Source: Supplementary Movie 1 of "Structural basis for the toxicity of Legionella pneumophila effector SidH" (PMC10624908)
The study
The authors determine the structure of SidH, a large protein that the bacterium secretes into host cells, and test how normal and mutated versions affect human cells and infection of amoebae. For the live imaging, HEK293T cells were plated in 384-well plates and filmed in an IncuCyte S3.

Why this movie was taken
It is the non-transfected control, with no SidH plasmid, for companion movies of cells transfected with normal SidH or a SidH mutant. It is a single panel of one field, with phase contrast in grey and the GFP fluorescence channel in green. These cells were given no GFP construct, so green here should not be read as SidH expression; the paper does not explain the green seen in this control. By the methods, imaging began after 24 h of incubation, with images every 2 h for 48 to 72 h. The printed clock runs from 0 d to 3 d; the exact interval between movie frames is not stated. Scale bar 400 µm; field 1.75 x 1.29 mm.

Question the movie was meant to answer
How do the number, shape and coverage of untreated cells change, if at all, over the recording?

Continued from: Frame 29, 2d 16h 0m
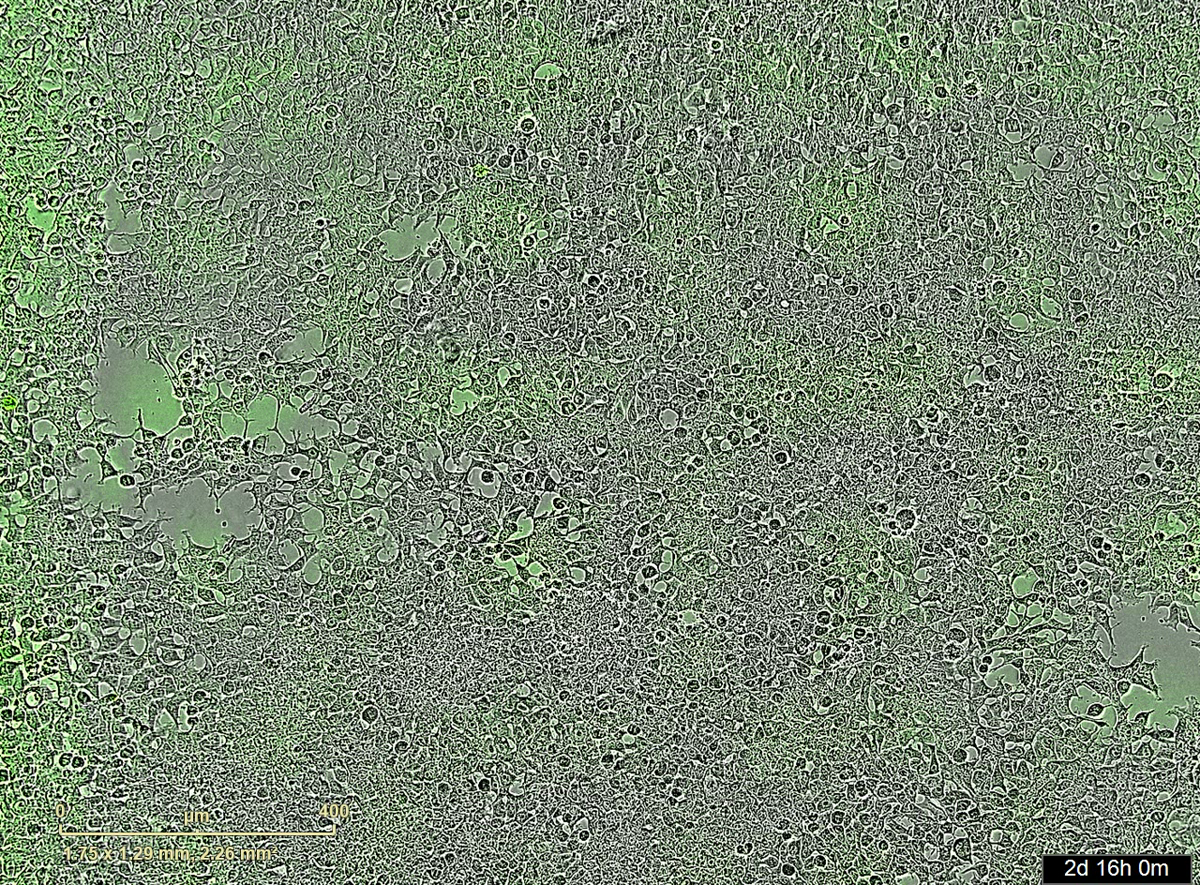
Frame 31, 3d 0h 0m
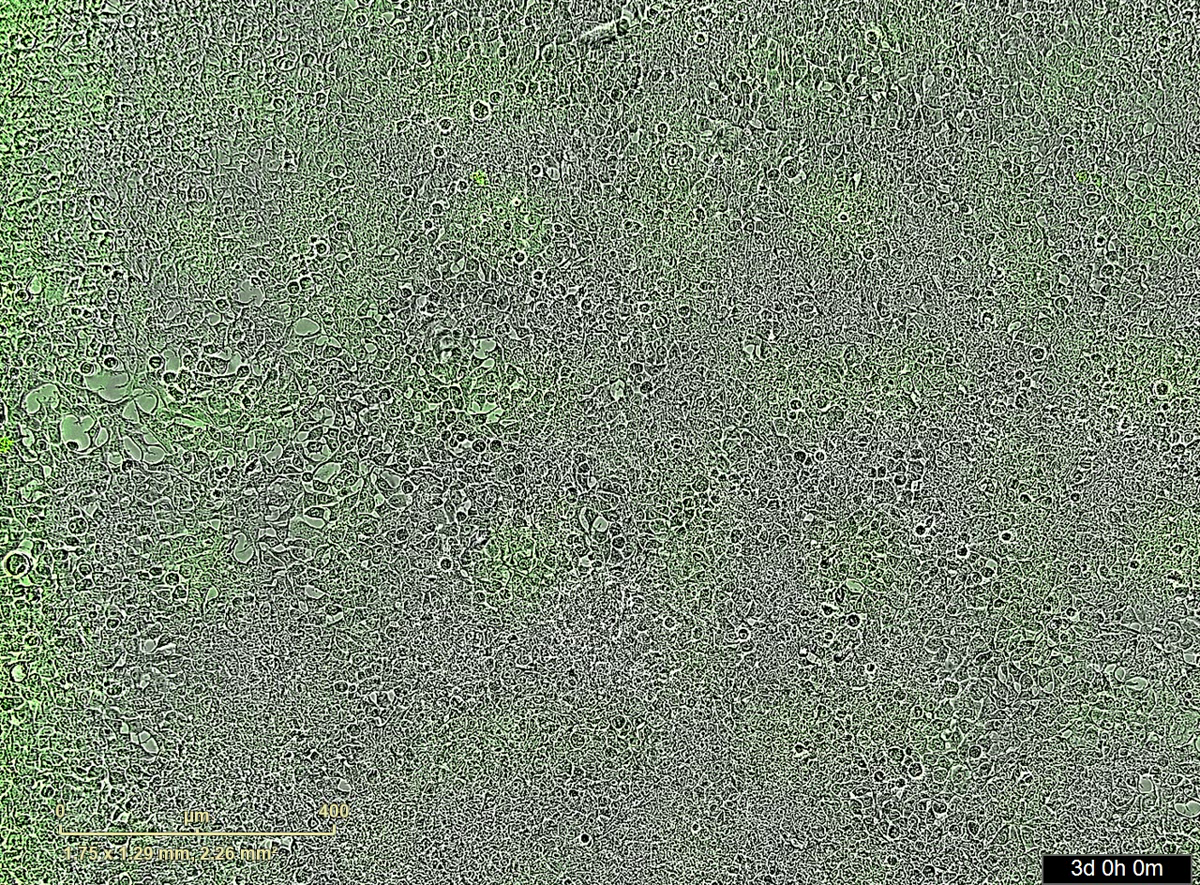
The HEK293T culture completes its transition to an almost continuous monolayer as cells invade the last free substrate, and coverage reaches about 98%. The opening left of the upper centre seals by 2d 18h. The gap at the lower-right edge, still open at 2d 18h, is filled by 3d 0h. In the left-centre, the rounded gap shrinks and the opening below it is overgrown, so the earlier tension-driven retreat was temporary; the main openings left are small, lobed ones there.

The established sheet stays dense, with cell outlines finer and harder to separate in places. Division probably keeps supplying cells, which pack into smaller areas and may overlap. Coverage is now almost saturated, so it can no longer measure growth, and contact inhibition cannot be judged from it.

Scattered round cells remain, some probably mitotic. The beaded cluster is no longer distinguishable among round neighbours, leaving its fate unresolved. The broad fluorescence has fallen to under a fifth of its starting level on the display while the cells multiplied, as expected of background rather than expression; one compact cell at the left edge that stands out locally is probably autofluorescent. Overall, the untreated cells attach, spread and multiply to near confluence, with no widespread rounding or loss.

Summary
HEK293T cells build a monolayer by adhering, spreading, joining neighbours and dividing. At clock zero, sparse cells are mostly compact, with a few spread cells and small islands. By 8 h many have flattened and put out protrusions, so much of the early rounding was reversible. By 16 h islands have enlarged and fused, though some contacts have come apart, probably because contractility exceeded junction or adhesion strength. From about 1d 4h coverage rises while dense regions stay dense, so division probably contributes increasingly; two lone cells (8 to 16 h; 16 to 18 h) rounded and respread or paired as dividing cells do, but no cleavage was caught. Islands bridge into a network by 1d 12h and a single connected sheet by 2d 0h, when a third of the substrate is still bare. At 2d 8h the remaining gaps are mostly enclosed. Some reopen temporarily in the sparse left-centre, but nearly all have closed by 3d 0h, leaving small openings there. Apparent death is limited to scattered cells or clusters. The broad fluorescence ignores cell outlines, fades as cells multiply and resembles patches in the companion movies, so it reads as background.

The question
The movie answers clearly for coverage, well for shape and only partly for number. Segmented coverage rises from about 5 to 7% of the field at 0d 0h to 34 to 39% at 1d 12h, about 65% at 2d 0h, 85% at 2d 8h and 98% at 3d 0h. Cells change from compact to flat, angular and spiky by 16 h, then become tightly packed with less distinct outlines; scattered round cells persist. Cell number clearly increases, but without nuclear labelling it cannot be counted in dense areas, nor division separated from immigration. Widespread rounding or loss never appears. By the same measure the companion fields, starting similarly sparse, reach about a quarter with normal SidH and nearly nine-tenths with the mutant. Each is one field.

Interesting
Covered area doubles about every 13 to 16 h over the first 36 h, and grows fourteen- to nineteenfold overall, faster than one division a day (eightfold). One HEK293 study reports batch doubling times of 32 to 48 h (PMC9485887). Spreading, immigration, late settling or faster cycling could supply the rest. I am moderately confident of the mismatch, but not its cause. Nuclear-reporter counts, EdU labelling and whole-well imaging would test this.

Sparse islands split, open holes and retreat (16 h to 1d 4h; 2d 16h), while dense sheets mostly hold. Crowding may strengthen junctions or share tension. The retreats are clear; the mechanism is a guess. HEK293T cells without N-cadherin grow as isolated cells (PMC5936767), so partial knockdown, low-dose blebbistatin and traction-force microscopy at several densities would test it.

A left-hand group drew into a knobbly clump by 1d 6h, yet put out protrusions by 1d 10h and reached a spread neighbour by 1d 12h, while an early beaded cluster never respread. Compaction may therefore be a reversible, weakly adherent state as well as a sign of death. Confidence is low to moderate, since the clump stayed thick and cells were not tracked individually. Imaging every few minutes with annexin V, a caspase-3/7 reporter and a nuclear label would separate these fates, which matters when scoring SidH toxicity by rounding.

